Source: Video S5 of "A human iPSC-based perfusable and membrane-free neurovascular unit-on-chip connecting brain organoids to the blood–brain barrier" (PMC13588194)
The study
The authors build a microfluidic chip in which a slice of human iPSC-derived cortical brain organoid sits in an open-top chamber, next to a channel for brain-vessel cells. A hydrogel strip, with no porous membrane, separates the two. They test how the cell types behave together.

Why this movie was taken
It is one of five live recordings of organoid slices cultured with endothelial cells, brain pericytes or both. From the file order this is probably the chip with both, but that is unsure. Endothelial cells are seeded in the channel, pericytes in the collagen I gel, and the slice is placed as close to the gel as possible. Brightfield (grey) is overlaid with GFP (green), expressed from an AAV under the GFAP promoter to mark astrocytes; the other cells are not described as fluorescently labelled. Single panel, 47 frames over about 90 h (roughly 2 h apart, inferred). Scale bar 500 µm.

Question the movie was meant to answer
How do the organoid slice and its GFAP-GFP cells behave over time in this co-culture?

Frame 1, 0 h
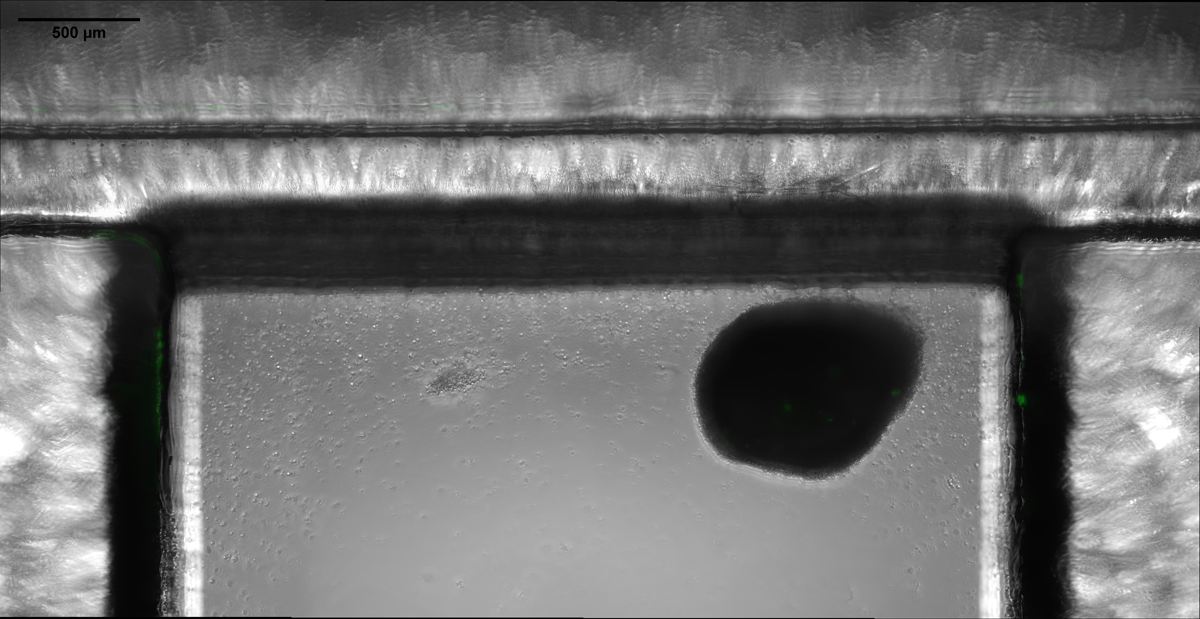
The system is a minimal neurovascular unit: a slice of human cortical brain organoid holding neurons, progenitors and astrocytes, facing a collagen gel and a vessel channel with no membrane between them. If this is the full co-culture, pericytes sit in the gel and endothelial cells in the channel. In the brain, astrocyte endfeet ensheathe vessels, pericytes share the endothelial basement membrane, and their combined signals maintain the barrier. Here the cells can exchange soluble factors and, in principle, migrate until they touch. The movie probes whether the slice stays intact, attaches and sends out cells or processes, and whether astrocytes take part.

At the start the tissue is compact and not yet engaged with its surroundings. The slice, nearly 1 mm across, is dense enough to block transmitted light, and its rounded border shows no clear outgrowth, although it lies within about 100 µm of the chamber's gel-side edge. Only a few dim GFAP-GFP spots show, so detectable astrocytes are sparse; low AAV expression or signal lost in thick tissue could hide others. Signal along the chamber walls is probably not astrocytic. Small round bodies on the floor, including one loose cluster, could be unattached stray vascular cells, cells shed by slicing, or debris; brightfield cannot identify them.

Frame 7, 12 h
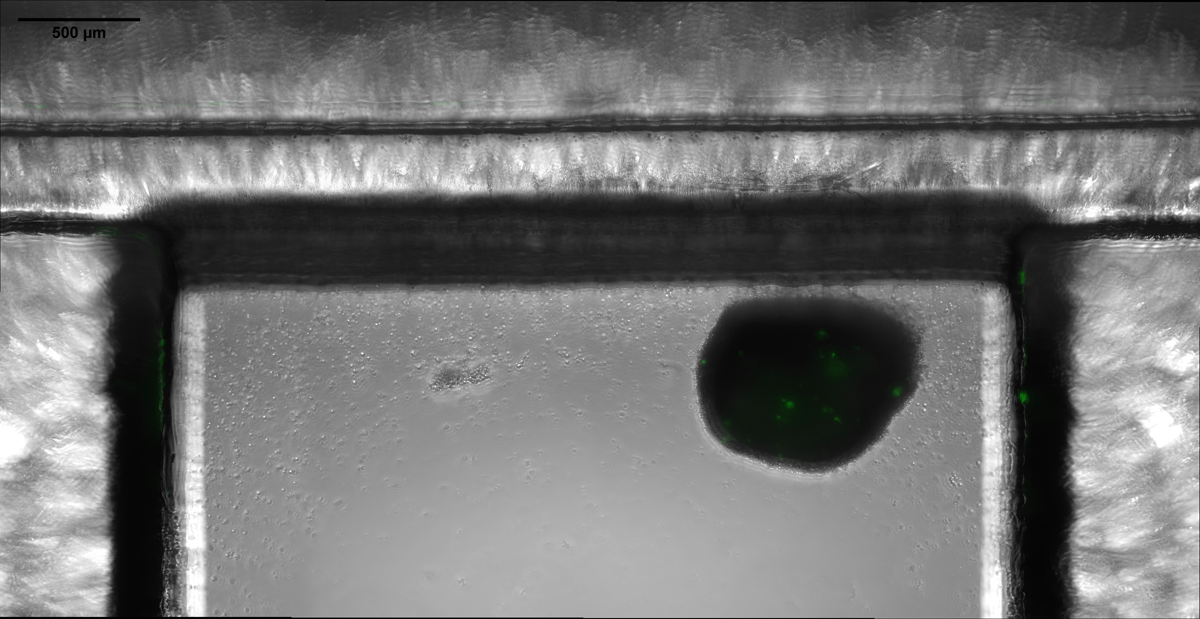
More of the slice's cells now report GFAP promoter activity. The few GFP spots present at the start brighten steadily from the first frames, the central one more than doubling by 12 h, while new ones emerge toward the gel-facing side and at the slice margin. Wall-associated signal changes little, so brighter imaging alone is an unlikely explanation. Because so many separate cells brighten in parallel while the interior ones stay put, the cause is probably GFP accumulation in astrocytes that were already there, rather than division or migration. AAV genomes typically take days to become fully expressed. Slicing injury or vascular-cell factors could also raise GFAP transcription, but this movie alone cannot separate these. This supports the earlier suspicion that low expression hid astrocytes. Hazy patches are probably labelled cells deeper in the scattering tissue.

The slice remains cohesive but is already changing shape. On the flank away from the near side wall its gel-facing shoulder fills outward by roughly 70 µm, turning a sloping edge into a steeper corner, and a labelled marginal cell moves toward the gel with it. Tissue contractility, adhesion or settling could drive this. No clear outgrowth bridges it to the gel, and the floor bodies show no obvious spreading.

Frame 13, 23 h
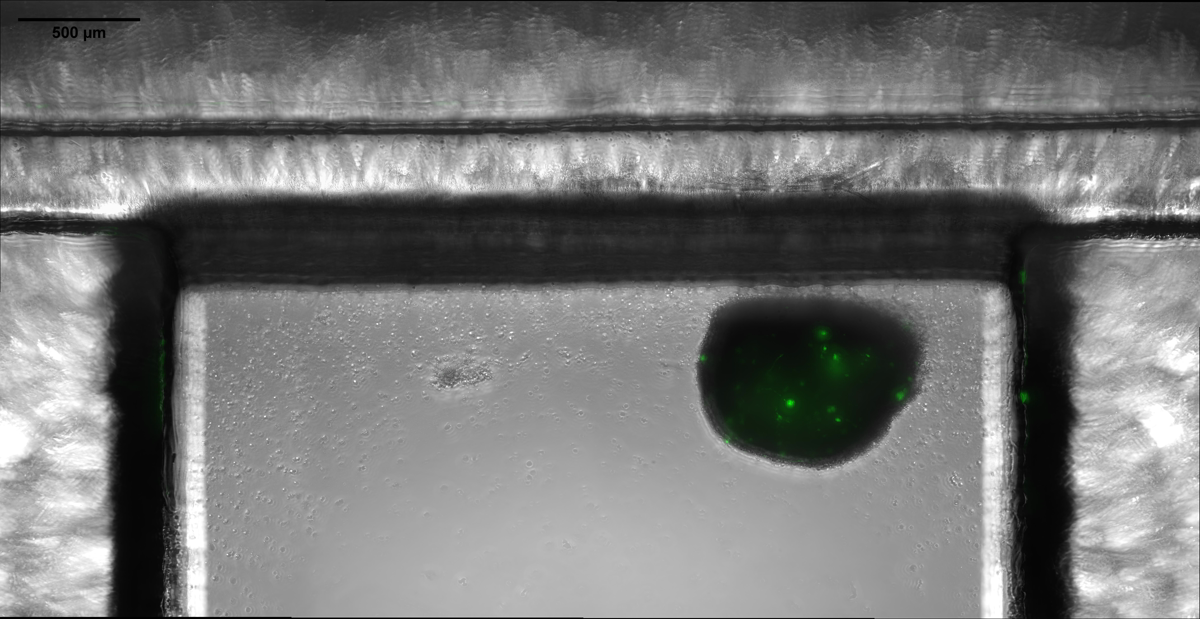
The slice's GFAP-GFP cells keep accumulating reporter steadily, with no sudden switch. The same scattered cells, in the interior and at the margin, brighten while holding their relative positions, and a few fainter ones become detectable. This strengthens the case for maturing AAV expression in resident astrocytes over migration or division, though rising GFAP transcription could still contribute. The diffuse glow through the slice also grows, probably from deeper labelled cells and their fine processes. A few faint thread-like signals now appear between the bright spots; they may be astrocyte processes filling with enough GFP to see, rather than newly grown ones.

The slice stays cohesive. Its shoulder on the side away from the near side wall creeps outward by about another 30 µm while the lower flank flattens and draws in slightly, which could reflect mild tissue tension or settling. No labelled cell visibly leaves it for the gel. The loose floor cluster keeps its overall extent, so there is no sign yet that its members pull together or spread, and their identity remains unknown.

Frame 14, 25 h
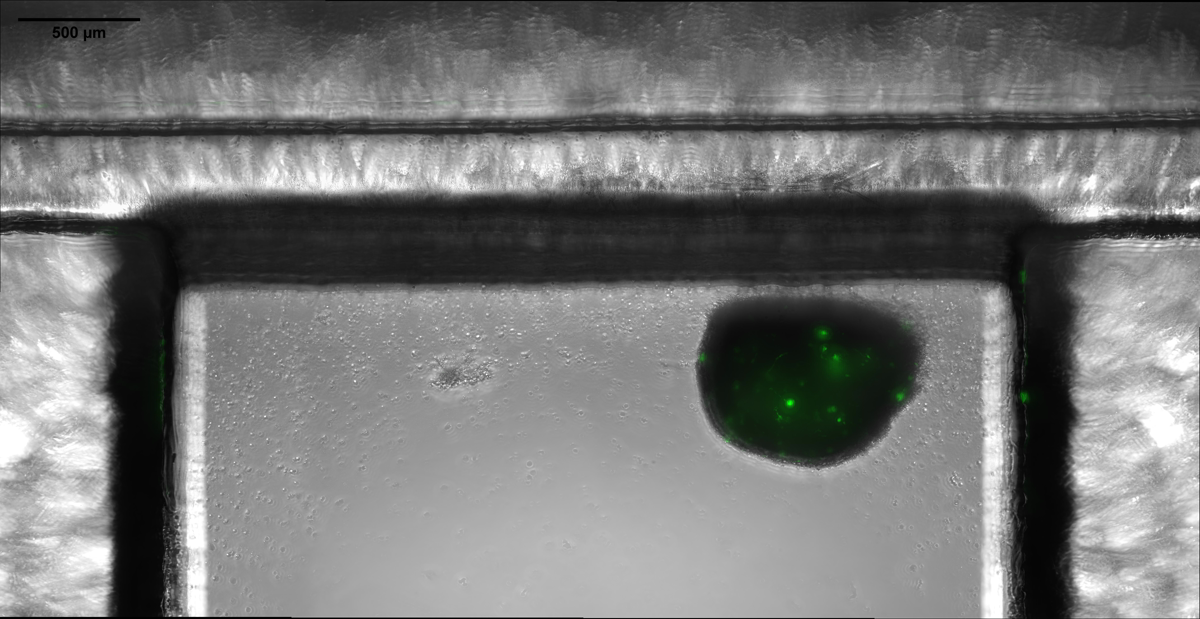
The slice changes little over these two hours: its GFAP-GFP cells stay where they were, with mean reporter signal rising by about 15%, no faster than before, as expected if GFP is still slowly accumulating in resident astrocytes. The useful evidence is persistence. The fine thread in the upper interior and the short process beside the brightest cell reappear in the same places, so they are probably real labelled processes. The thread's gel-side end looks slightly longer and more bent, which could be a growing or remodelling tip, or simply more GFP filling a process already there. The labelled cell on the flank away from the near side wall looks softer, perhaps from a small shift in depth.

The slice remains cohesive, and no labelled cell crosses toward the gel. A thin, unlabelled strand lies on the floor beside that same flank. It was already there in the same form at 0 h and has not moved or lengthened, so it is more likely a fixed floor feature than an early neurite, and outgrowth is not established.

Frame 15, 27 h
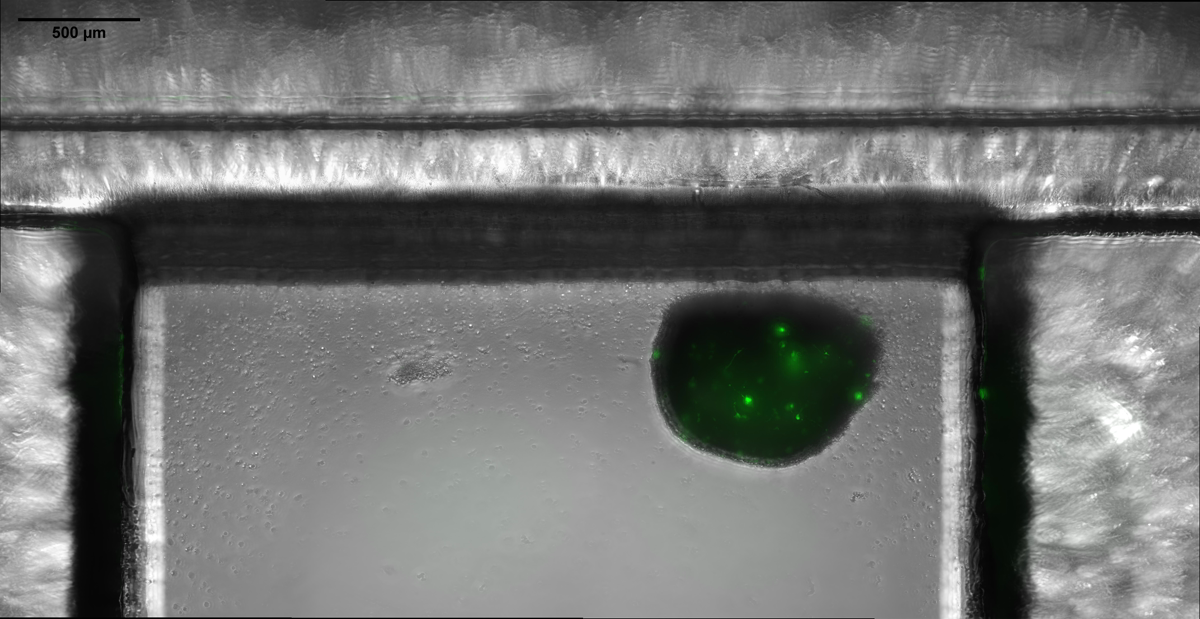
The slice and its GFAP-GFP cells show no convincing biological change across this step. The slice, the loose floor cluster and the chamber walls all jump together by about 165 µm, so the field was repositioned and no tissue migrated. Measured against the walls, the interior labelled cells keep their arrangement, so resident astrocytes are not migrating.

The imaging conditions changed with the jump, which limits what can be compared. A haze appears over the cell-free wall, and once it is subtracted the mean GFAP-GFP signal does not rise. The slice also looks about 30 µm wider and its far edge about 15 µm farther out, but a refocus explains a sudden change of this kind better than tissue spreading, which has so far been gradual. The flank cell nearest the side wall sharpens while the one on the opposite flank blurs, as expected from a new focal plane or slight tilt rather than a change in either cell.

The unlabelled strand beside the opposite flank persists without lengthening, in keeping with a fixed floor feature. No labelled process reaches the gel.

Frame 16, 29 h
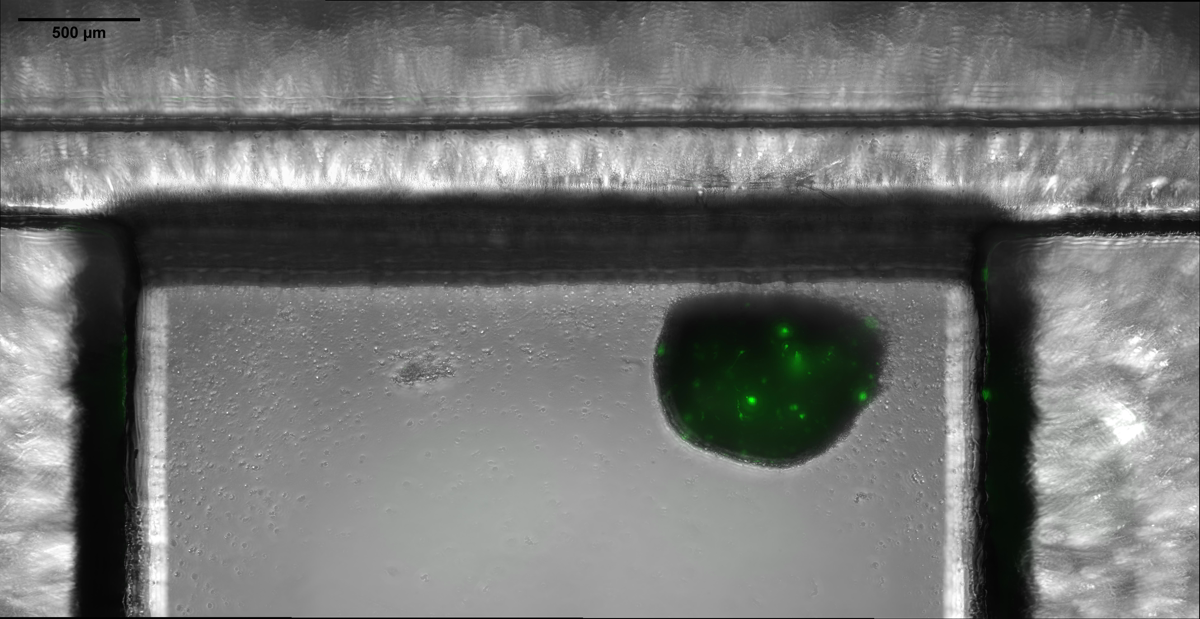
The slice holds its form while its GFAP-GFP cells continue to accumulate reporter. Slice, floor cluster and chamber walls all shift by the same small amount, so the field moved and the tissue did not. Relative to the walls, the interior labelled cells and the bright cell on the flank nearest the side wall keep their positions. The marginal cell on the opposite flank moves about 20 µm toward the gel side, probably carried by the shoulder of tissue that has been filling out there, although it is out of focus. None leaves the slice.

With the haze over the cell-free wall subtracted, mean reporter signal rises by about 15%, the same pace as before the field was repositioned, so expression did not stall. GFP is long-lived, so this shows continued accumulation in persisting cells, not that their GFAP promoter activity is constant or rising. One hazy patch at the gel-facing corner looks slightly clearer, through more GFP or a small depth change.

The margin nearest the side wall has a finely granular edge in both frames, probably loosely attached surface cells or debris. It does not extend as fibres.

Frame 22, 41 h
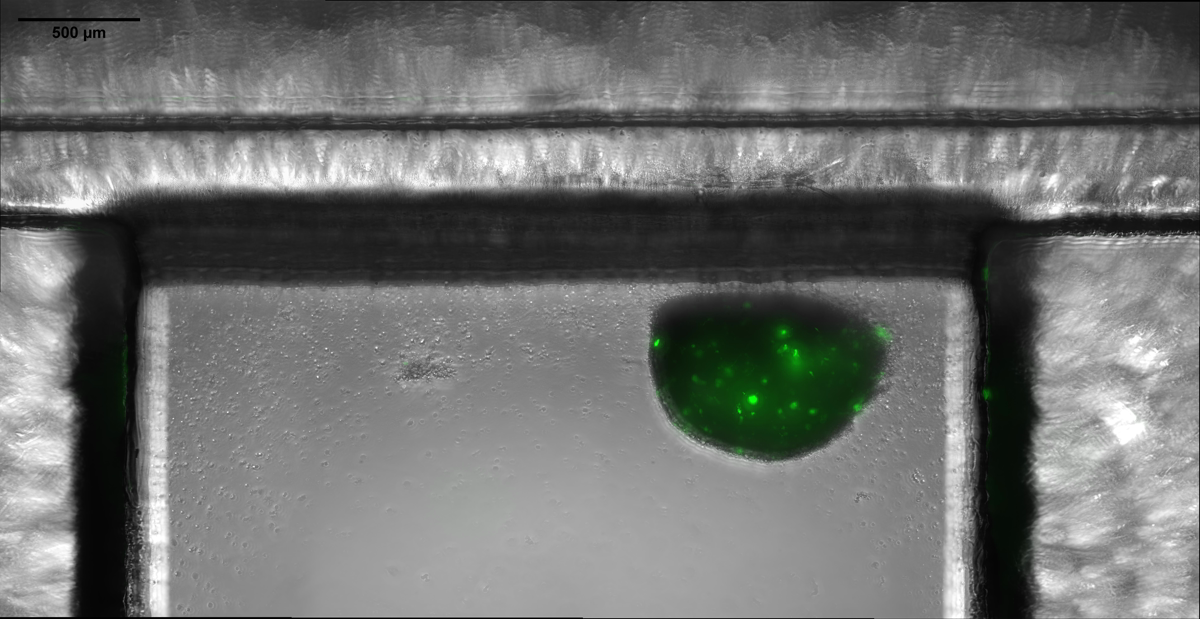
The slice keeps reshaping at its periphery while its core stays put. Over these 12 h its far edge draws about 25 µm toward the gel side and its flanks widen slightly, giving a broader dome with almost unchanged area. Most interior GFAP-GFP cells hold position. The marginal cell nearest the side wall shifts roughly 50 µm along the edge, away from the gel, while the one on the opposite flank rides about 30 µm toward it. Chamber walls stay fixed, so this is real tissue movement, probably surface tension and cell contractility, perhaps with local adhesion; one-sided attraction to the gel is not shown.

Reporter keeps accumulating, with more faint interior cells detectable and the opposite-flank cell brightening markedly from about 35 h, while wall signal stays steady. A small GFP spot also becomes detectable in the loose floor cluster by 41 h. It could be a shed organoid cell or a vascular cell that took up stray AAV. The labelled patch at the gel-facing corner brightens and reaches slightly beyond the dark tissue, a possible early astrocyte protrusion. Nearby, the granular margin grows ragged, unlabelled projections, so it may be more than debris. The interior thread fades, through retraction or a depth change.

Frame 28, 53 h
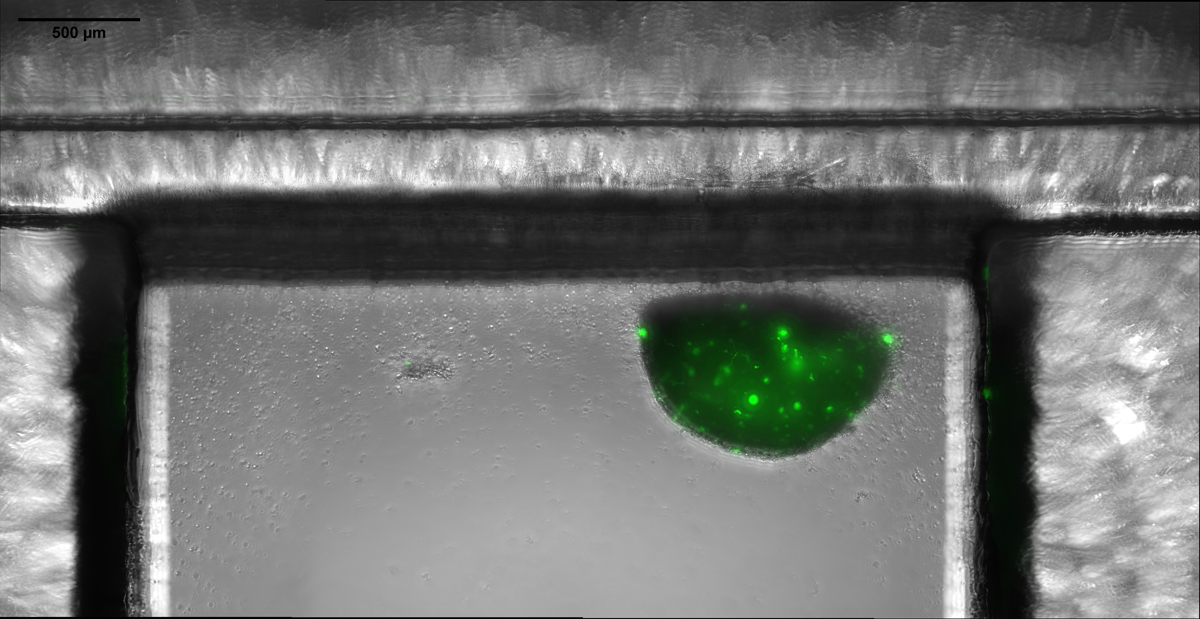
The slice keeps broadening parallel to the gel while its core and far edge hardly shift. The advance is uneven. The corner away from the near side wall moves out about 45 µm, carrying a GFAP-GFP cell roughly 70 µm outward and toward the gel. The side-wall flank gains only about 15 µm, and its labelled corner patch moves outward and away from the gel. The projected area stays constant, so tissue is being redistributed rather than flattening over more floor. Adhesion or pulling at the margin would fit, though single-cell migration could contribute. Because the corner sharpens, rounding by surface tension, suggested at 41 h, now looks less likely.

The corner cell rounds up from about 49 h, perhaps by retracting processes or turning in depth. At the other corner, the labelled patch becomes a compact bright body, weakening the protrusion reading. Several interior cells sharpen, while a marginal cell on the side-wall flank fades, through depth or real loss. The GFP spot in the floor cluster brightens about threefold.

On the side-wall flank, short unlabelled streaks now radiate from the ragged margin across the floor, with a few labelled specks just outside the tissue. This is probably the first true outgrowth. No labelled bridge reaches the gel.

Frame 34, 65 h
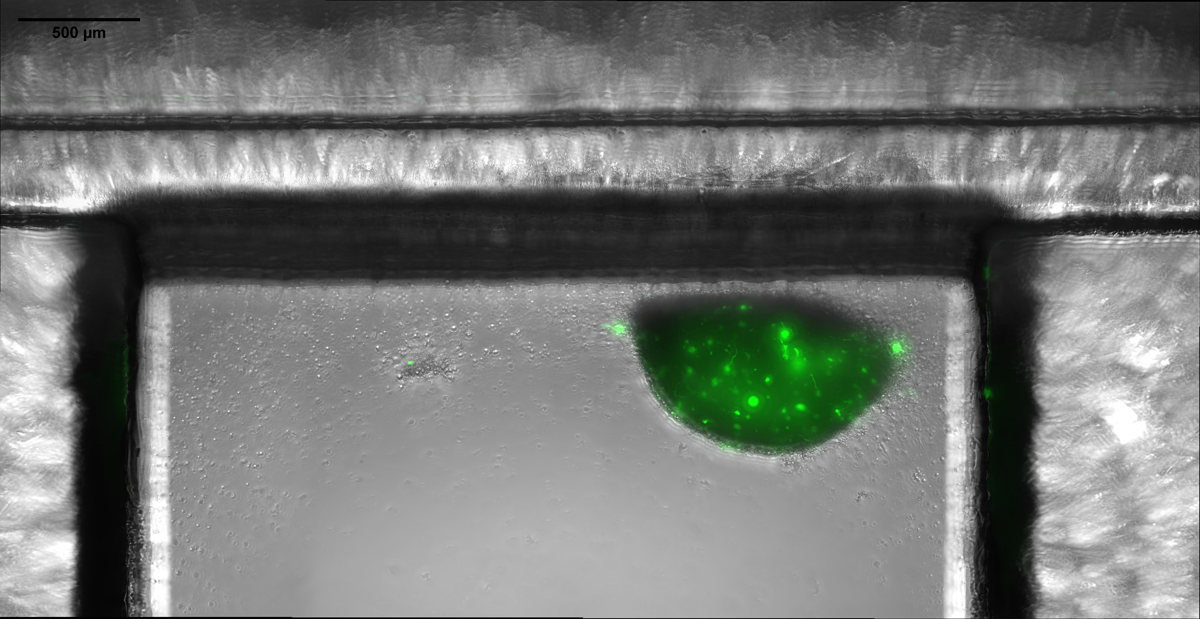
Labelled cells are now starting to leave the slice, and unlabelled outgrowth accompanies them. The GFAP-GFP cell at the corner away from the near side wall stays at the tissue edge until about 57 h, then moves roughly 90 µm outward by 65 h. The tissue edge follows only part way, so the cell is now clear of the dark tissue, which points to active migration rather than passive carriage. Its smooth outline turns spiky, with a thin extension in front, suggesting that it attached and is pulling itself along. The rounding noted at 53 h was therefore temporary. It is not alone: the floor around it becomes more textured, so unlabelled cells or neurites probably spread there too.

On the side-wall flank, unlabelled radial streaks become denser, and from about 59 h thin labelled strands extend with them, reaching about 150 µm beyond the dark tissue. These are probably glial processes or small elongated cells. A first unlabelled tuft also shows at the far margin by 65 h.

At the corner nearest the side wall, the labelled body grows short radiating processes, reviving the protrusion reading, and drifts outward but away from the gel. Outgrowth therefore runs in several directions. Inside the slice, a fine, straight labelled process becomes visible and lengthens.

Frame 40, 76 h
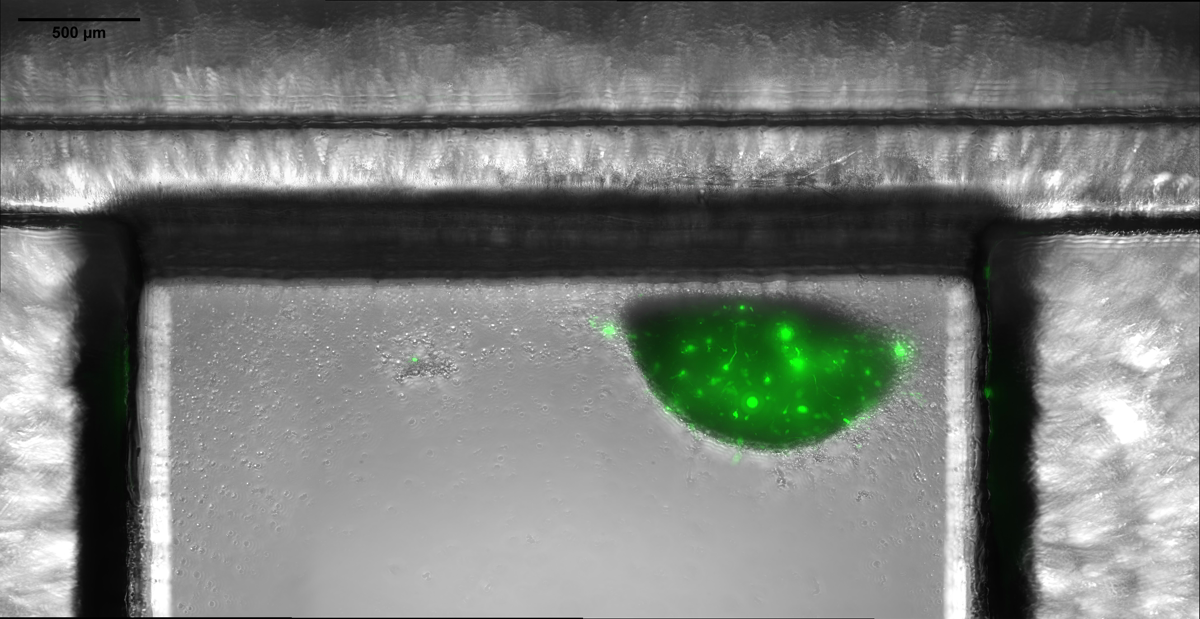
The slice is now releasing labelled cells or processes on several sides, while the first leaver slows. The GFAP-GFP cell beyond the corner away from the near side wall advances only about 40 µm in 11 h, and the tissue edge follows by about 30 µm, so it is barely pulling away. Its front lengthens until about 70 h and then holds as a branching extension, so it is probably still probing and gripping the floor. The opposite corner cell spreads into a larger, spikier shape with little net movement.

Labelled projections also emerge past the far margin from about 72 h, directly away from the gel, further weakening the idea of gel-directed attraction. The labelled strands on the side-wall flank multiply, and the unlabelled outgrowth there and around the first leaver becomes denser. Meanwhile the middle of the gel-facing edge edges away from the gel rather than closing the gap.

Inside, a fine process gains about half its visible length toward the gel side between about 65 and 70 h, then persists. Growth is likely, though GFP filling or a depth change could contribute. A cell in the flank away from the side wall also carries a short process toward the margin and creeps after it. No labelled bridge reaches the gel.

